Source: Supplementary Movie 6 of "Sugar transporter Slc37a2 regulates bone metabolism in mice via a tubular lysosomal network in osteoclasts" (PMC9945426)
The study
The authors examine Slc37a2, a member of the Slc37 solute carrier family, in mouse osteoclasts (bone-digesting cells) and their secretory lysosomes, comparing wild-type (WT) and Slc37a2 knockout (KO) cells.

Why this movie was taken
To compare how sugar-loaded lysosomes behave in the two genotypes. Osteoclasts grown from bone marrow monocytes were kept in 30 mM sucrose for 24 h, which gives lysosomes swollen with undigested sucrose ("sucrosomes"). They were labelled with LysoTracker Red (red, acidic compartments; spelled "LyosTracker" in the frames), given invertase (0.5 mg/ml, 1 h), which splits sucrose into glucose and fructose, then filmed live by confocal microscopy. Row A: WT left, KO right. Row B: the authors' drawings, not data. White arrows were added by the authors. Frames 3.9 s apart for 10 min, played at 11 fps; the file may contain pauses or repeats. No clock or scale bar is visible in the supplied frames.

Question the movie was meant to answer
After invertase, do the size, shape and movement of LysoTracker-labelled compartments change over time, and do WT and KO cells differ?

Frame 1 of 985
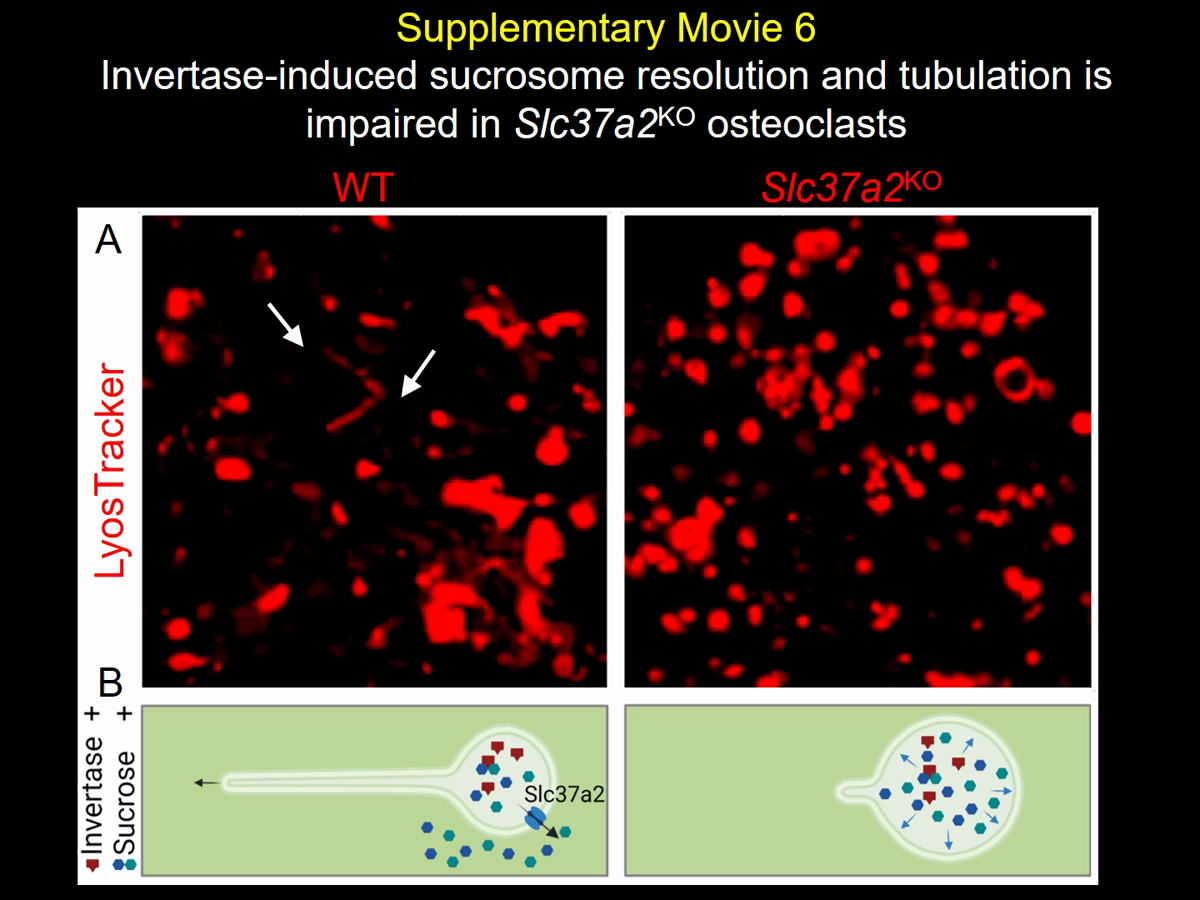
Osteoclasts digest bone with secretory lysosomes, acidic organelles that normally break down cargo, export the small products through membrane transporters, and remodel by fusion, fission and tubulation. Mammalian lysosomes cannot split sucrose, so endocytosed sucrose holds water osmotically and swells them into sucrosomes. Endocytosed invertase cuts each sucrose into glucose and fructose, which at first raises the solute load; a lysosome can shrink only if those sugars leave. In kidney fibroblasts, sucrosomes given invertase already put out reformation tubules at 1 h and have largely shrunk by 2 h (PMC11151095). The experiment asks whether this recovery needs Slc37a2; the drawn sugar export is the authors' model, not something LysoTracker measures.

After an hour of invertase, the genotypes already differ in these fields. WT lysosomes are mixed: thin, dim tubules, including the bent one between the arrows, lie among compact bodies and large, irregular clusters. KO lysosomes are mostly rounded and separate or clumped, with a few short, elongated profiles. One KO compartment has a labelled rim around a dark centre, possibly a swollen sucrosome, though small lysosomes ringing an unlabelled vacuole could look similar. Sucrosome lumens are acidic in those fibroblasts, so the filled, rounded KO bodies are candidate sucrosomes too. One still frame cannot show whether any are shrinking, extending or moving.

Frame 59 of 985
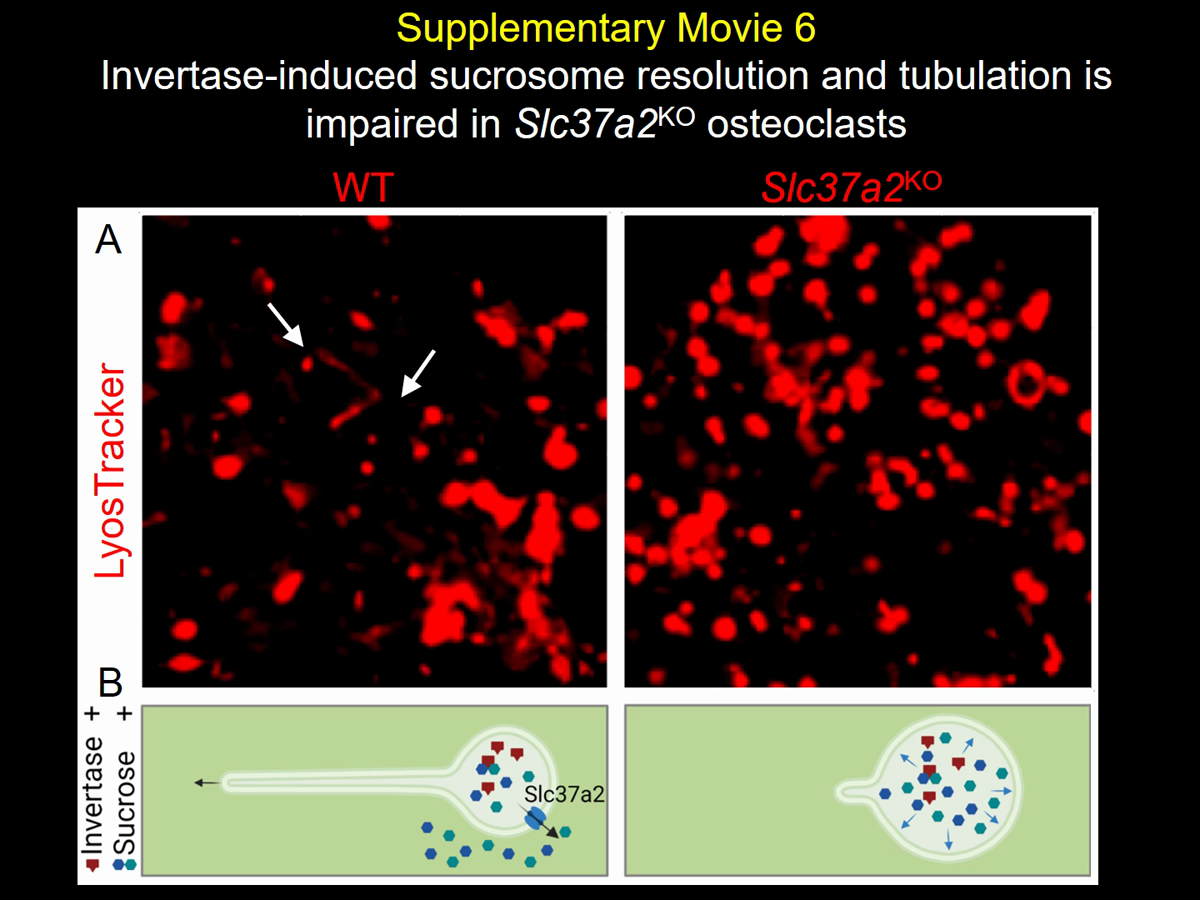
Lysosomes in both genotypes keep moving and rearranging, so losing Slc37a2 has not frozen traffic. The clearer difference is still in shape. The WT cell maintains its bent tubule, which keeps both arms and its kink while dimming slightly and extending no further. A small acidic body arrives near its upper end, without evidence that it fuses or buds off. Tubules need sustained support to resist collapsing into spheres, so microtubules or their motors probably hold this one, though neither is labelled.

KO lysosomes jostle, and their clusters loosen and regroup. Short curved or elongated profiles appear within them, but these could be touching vesicles, and none becomes a long tubule. The rimmed compartment drifts slightly yet stays open and does not shrink, while its neighbours change places. That coherence favours a single swollen sucrosome over a chance ring of small lysosomes. Retained sugar would explain its persistence, but LysoTracker cannot show this, and the interval is short.

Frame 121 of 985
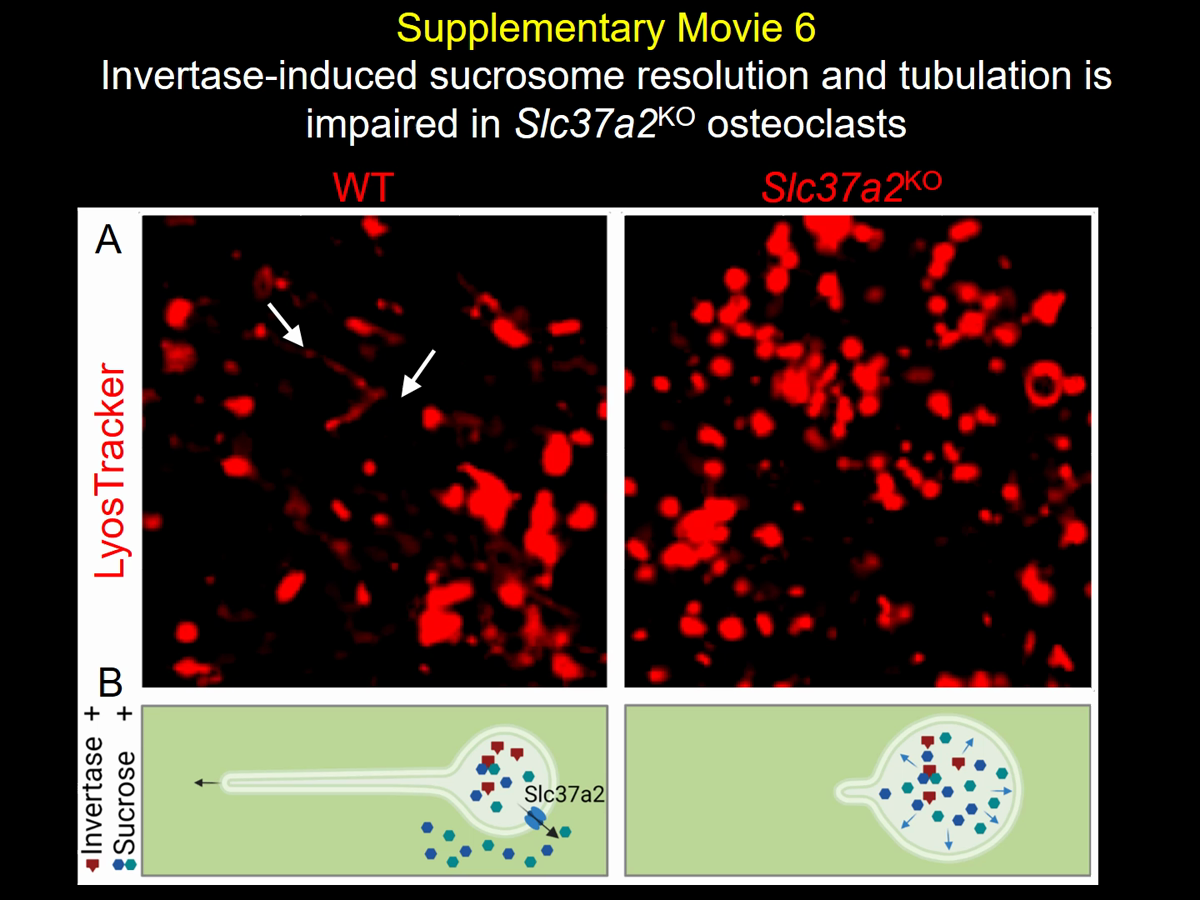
WT lysosomes are now drawing membrane out into new tubules as well as maintaining old ones. Near the top of the cell, an irregular cluster resolves into a compact body with a thin, slightly beaded process, which lengthens over successive views. Such growth from a persistent body suggests pulling, probably by motors on microtubules, though several small lysosomes lined up could mimic part of it. The bent tubule keeps its kink, while its upper arm becomes traceable farther out as the small body there disappears. That could be extension, fusion or a better view of an existing arm. Fine strands also appear around the large lower cluster.

KO lysosomes rearrange locally, as the central cluster separates into distinct rounded and short rod-like profiles, but none grows a comparable tubule. They also shift together in one direction, so part of their apparent movement is the cell or the stage moving. The rimmed compartment is carried along with its small neighbour, which has sat beside it since the start, without clearly fusing, shrinking or sprouting. The defect therefore looks more like failed remodelling than failed transport, consistent with trapped sugar keeping membranes taut, though neither sugar nor tension is measured.

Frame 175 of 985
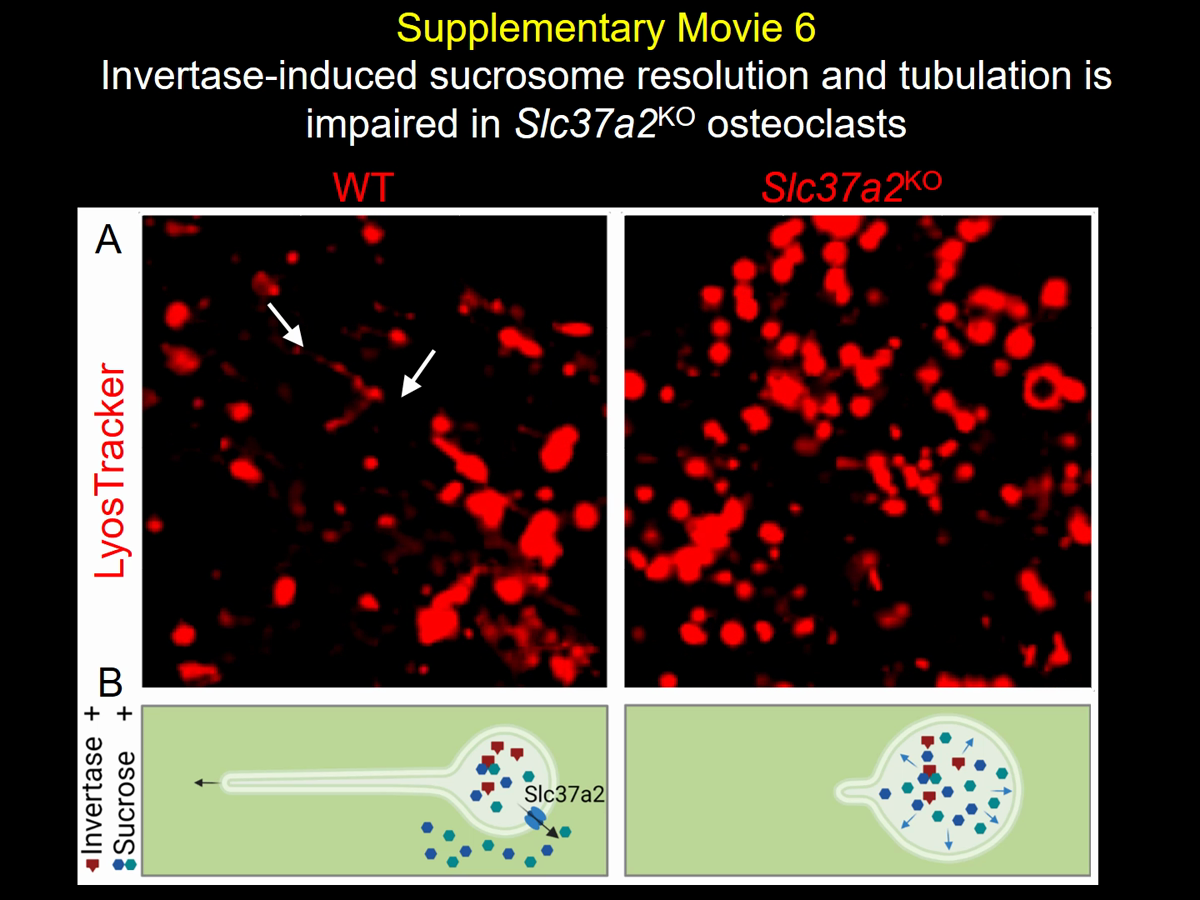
WT lysosomes now show the reverse side of tubulation: membrane drawn out can also be lost or separated. Near the top of the cell, the process that had grown from a compact body no longer joins it, leaving small fragments beyond a gap. Fission or partial retraction would explain this, as would the neck leaving the focal plane. Meanwhile the large lower cluster sends a thick, tapering extension toward a small rounded neighbour. It reaches that body, then narrows where it leaves the cluster and becomes a nearly separate club, probably pulled by motors. The bent tubule persists, and a small acidic body moves in to its kink and stays there, without proving fusion.

KO lysosomes keep shifting into rows and clumps. A short, thin rod appears low in the cell and a curved profile forms near the rimmed compartment, so elongation is not abolished, although touching vesicles could make the curve. The rimmed compartment's dark centre varies slightly, but its outer size holds, giving no clear sign of resolution.

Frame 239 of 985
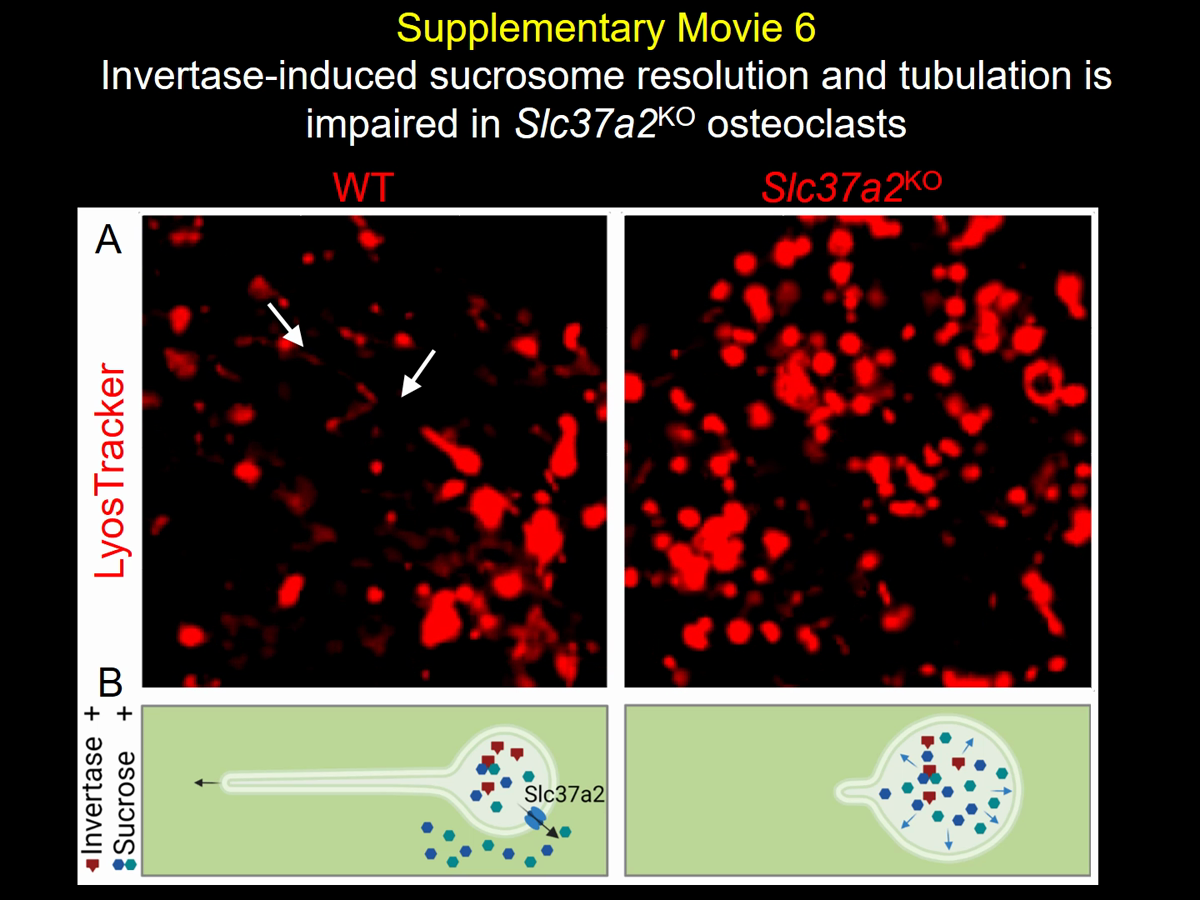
WT lysosomes now show traffic along a standing tubule. The small acidic body parked at the bent tubule's kink glides out along the upper arm to its far end, crossing it in about ten images (some 40 s at the stated interval). Such steady travel along the arm fits a motor-driven lysosome on the same microtubule, or a bulge moving inside the tubule. Behind it the upper arm fades, through thinning, fission or focal drift.

The thick club that had narrowed beside the large cluster now lies apart from it as a tapered, tadpole-like body, and its rounded neighbour has merged with its tip or lies against it. Another oval lysosome stretches into a drumstick with a narrowed neck, although a second lysosome pressed against it could look alike. Lower down, an oblique arm of the cluster is lost, leaving a compact body.

A KO rod forms by joining and not by growth: a separate rod-shaped lysosome low in the cell meets a rounder one end to end, and the pair becomes one thick, tapering rod about five times longer than wide. Fusion or close contact could explain the union. The earlier thin rod shortens to a spot. The rimmed compartment still encloses a dark centre, with no clear loss of outer size.

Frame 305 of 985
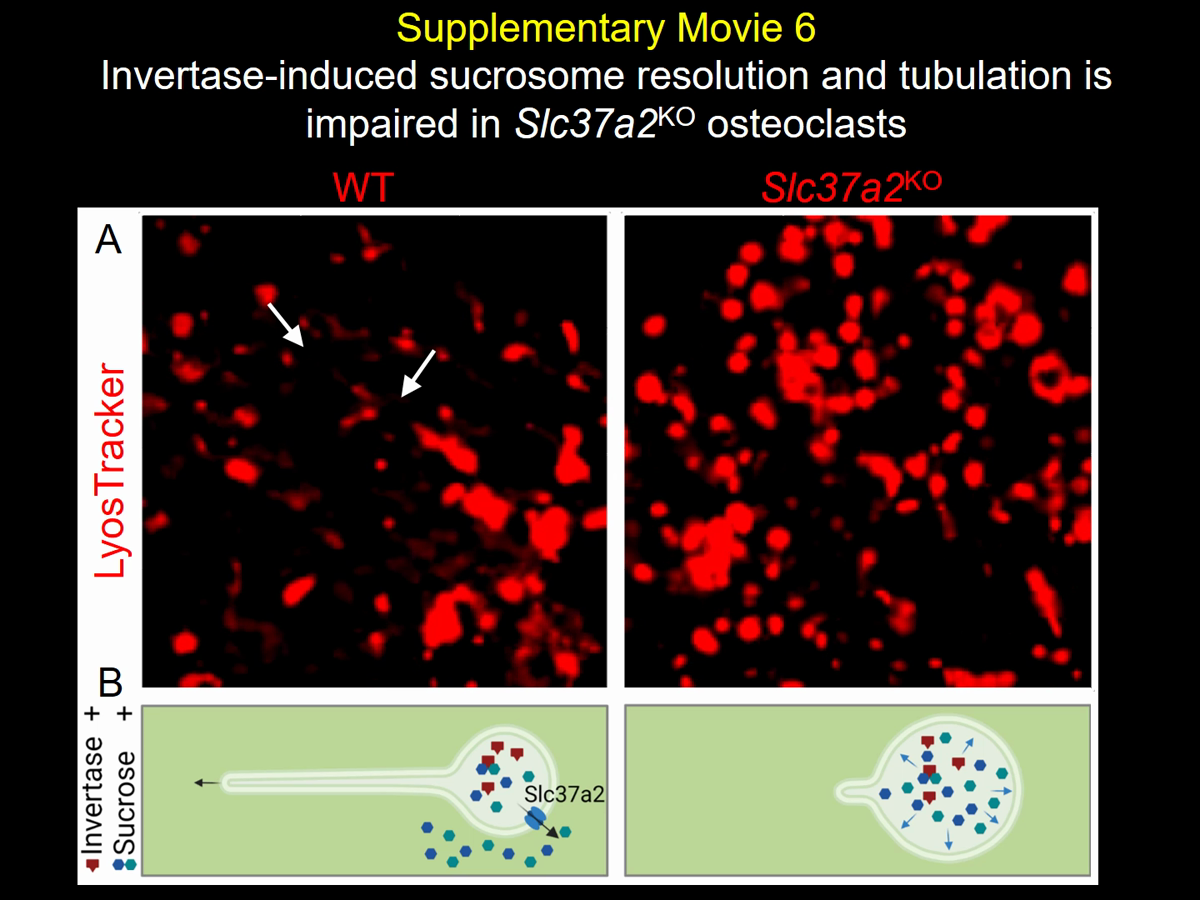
WT tubules prove dynamic even when they last: the bent tubule recovers, then breaks down. Its upper arm becomes faintly traceable again up to the kink, so its fading was partly reversible, perhaps a focal shift. The continuous line then gives way to short bodies around the former kink, suggesting fission or retraction, although renewed focal loss remains possible. The tadpole-like lysosome that had left the large cluster, now drumstick-shaped, briefly draws its narrow end into a hair-thin tip. The tip then disappears and the lysosome becomes shorter and broader-necked, as if a pulling force had been released. Elsewhere, a faint curved strand appears low in the cell, so thin profiles continue to form.

KO lysosomes can also hold an elongated form. The thick rod low in the cell keeps its full length throughout this interval, without thinning into a tubule. Other KO protrusions are brief: one body puts out a short rod that is later absent as it rounds up, while another thin rod appears below a small cluster. Drawing membrane out thinly, more than elongating at all, looks like the weaker step. The rimmed compartment's dark centre narrows, but its outer size barely changes, so this is not clear resolution.

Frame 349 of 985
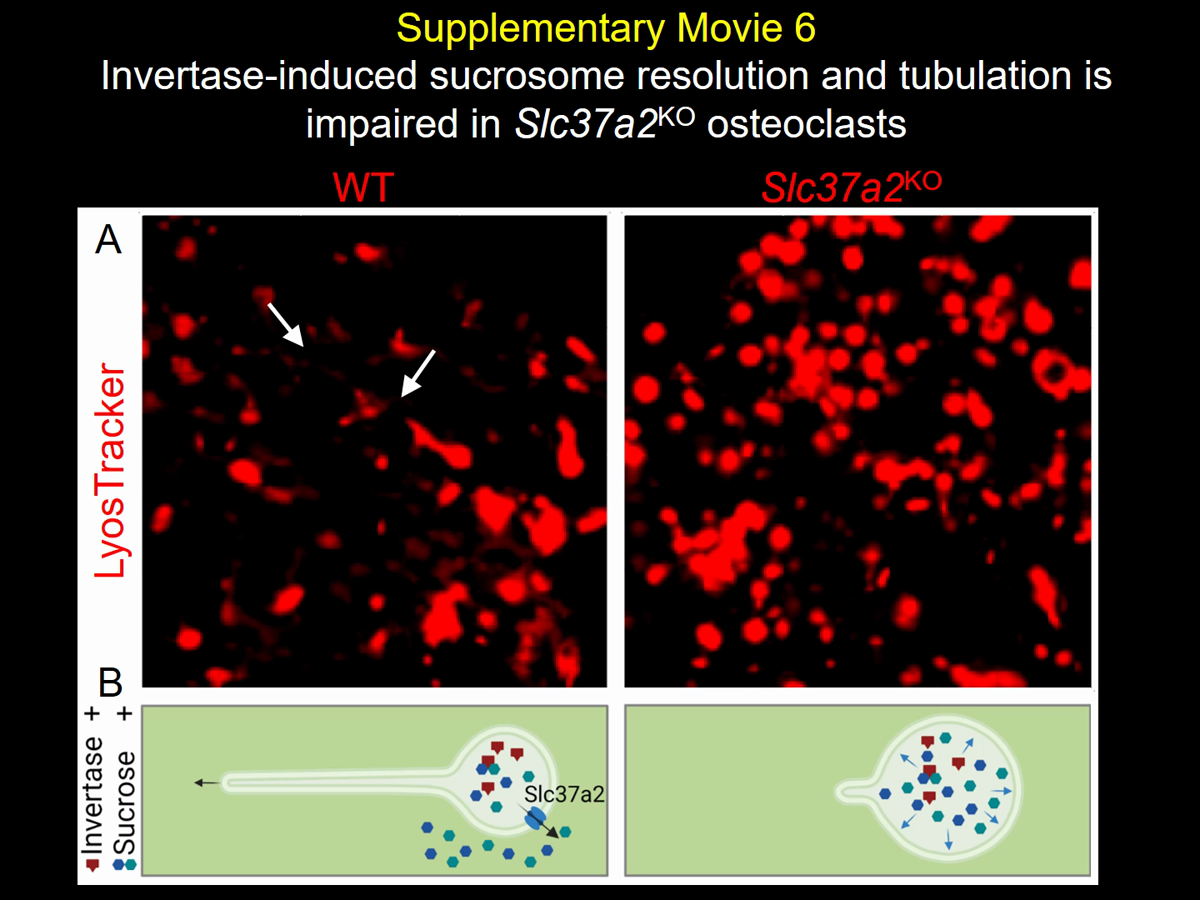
WT lysosomes keep being pulled out and released, and the drumstick-shaped one shows that this cycle can repeat. After shortening, it narrows again into a long taper opposite its round end, which suggests that pulling has resumed. Nearby, a knobby lysosome becomes pear-shaped. Other extensions disappear: the curved strand low in the cell shrinks to a spot, and the bent tubule does not reform. Retraction, fission or focal loss could each explain this.

KO lysosomes also remodel. One short, curved profile at the cell's edge breaks into a string of small spots that then fade, so fission may survive without Slc37a2, though it could have been touching vesicles separating. The thick, tapering rod ends shorter and broader, while neighbouring bodies line up in a chain, touching or fusing. The rimmed compartment's dark centre opens and rounds up again. Its earlier narrowing was therefore reversible, perhaps deformation or focal drift, and not the start of resolution.

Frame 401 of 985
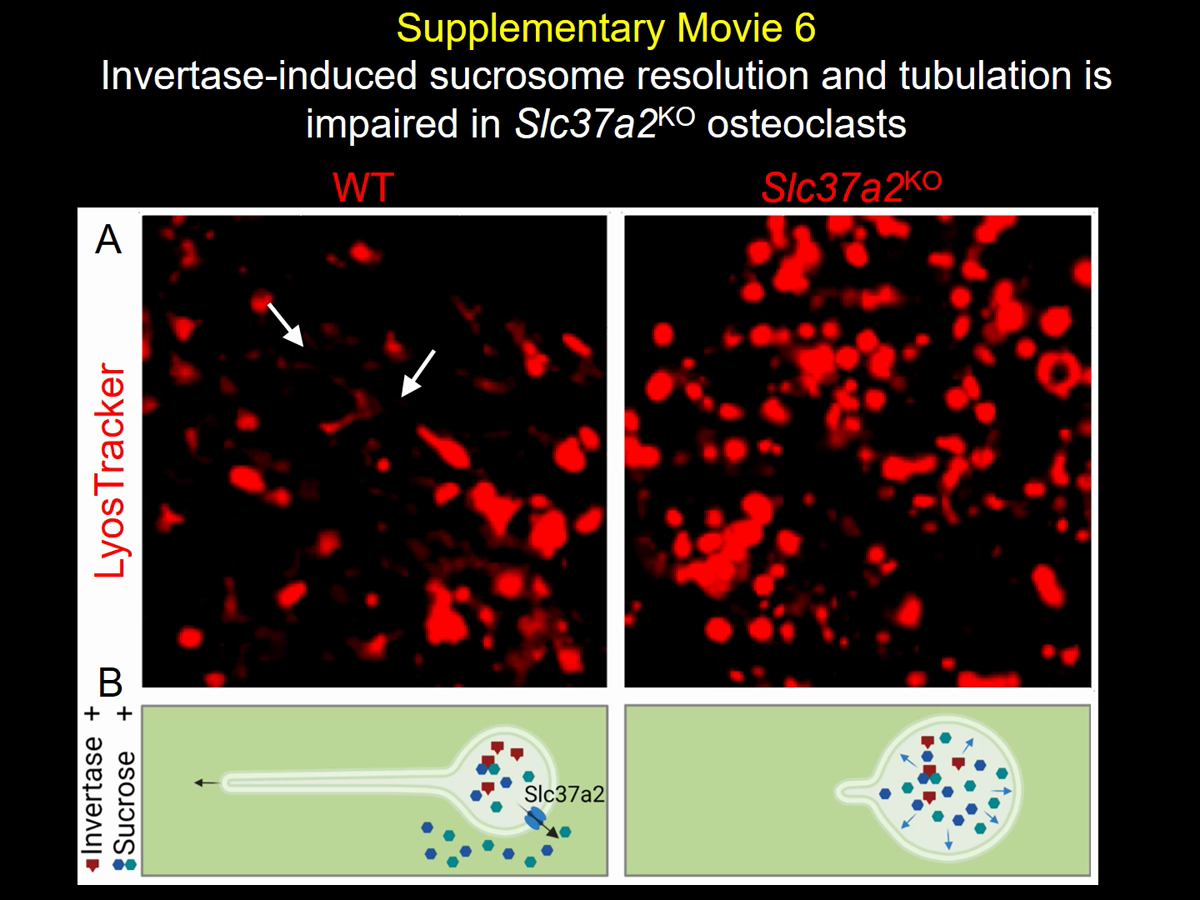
WT lysosomes rebuild an elongated form between the arrows, near where the old bent tubule broke down. A knobby body there draws into an oblique, thin process that becomes continuous over several views and still joins a broader end now. The process is shorter than the former tubule, and small lysosomes aligning could contribute, but its persistence fits membrane being drawn out again, probably by motors. Other WT lysosomes relax: the pear-shaped one loses its narrow end and rounds up, and the drumstick's long taper shortens into a plumper spindle. Extension and recoil therefore continue side by side, without all lysosomes moving toward one shape.

KO lysosomes mostly lean toward compact forms. The former thick rod low in the cell becomes a smooth oval about two-thirds as long, and the large lower cluster loosens into distinct rounded bodies. One KO strand goes the other way: below the central chain, a beaded link to a faint terminal body becomes a smooth, curved strand and is still out now, by elongation or by neighbours joining. The rimmed compartment keeps its size and open centre, giving no sign of resolution.

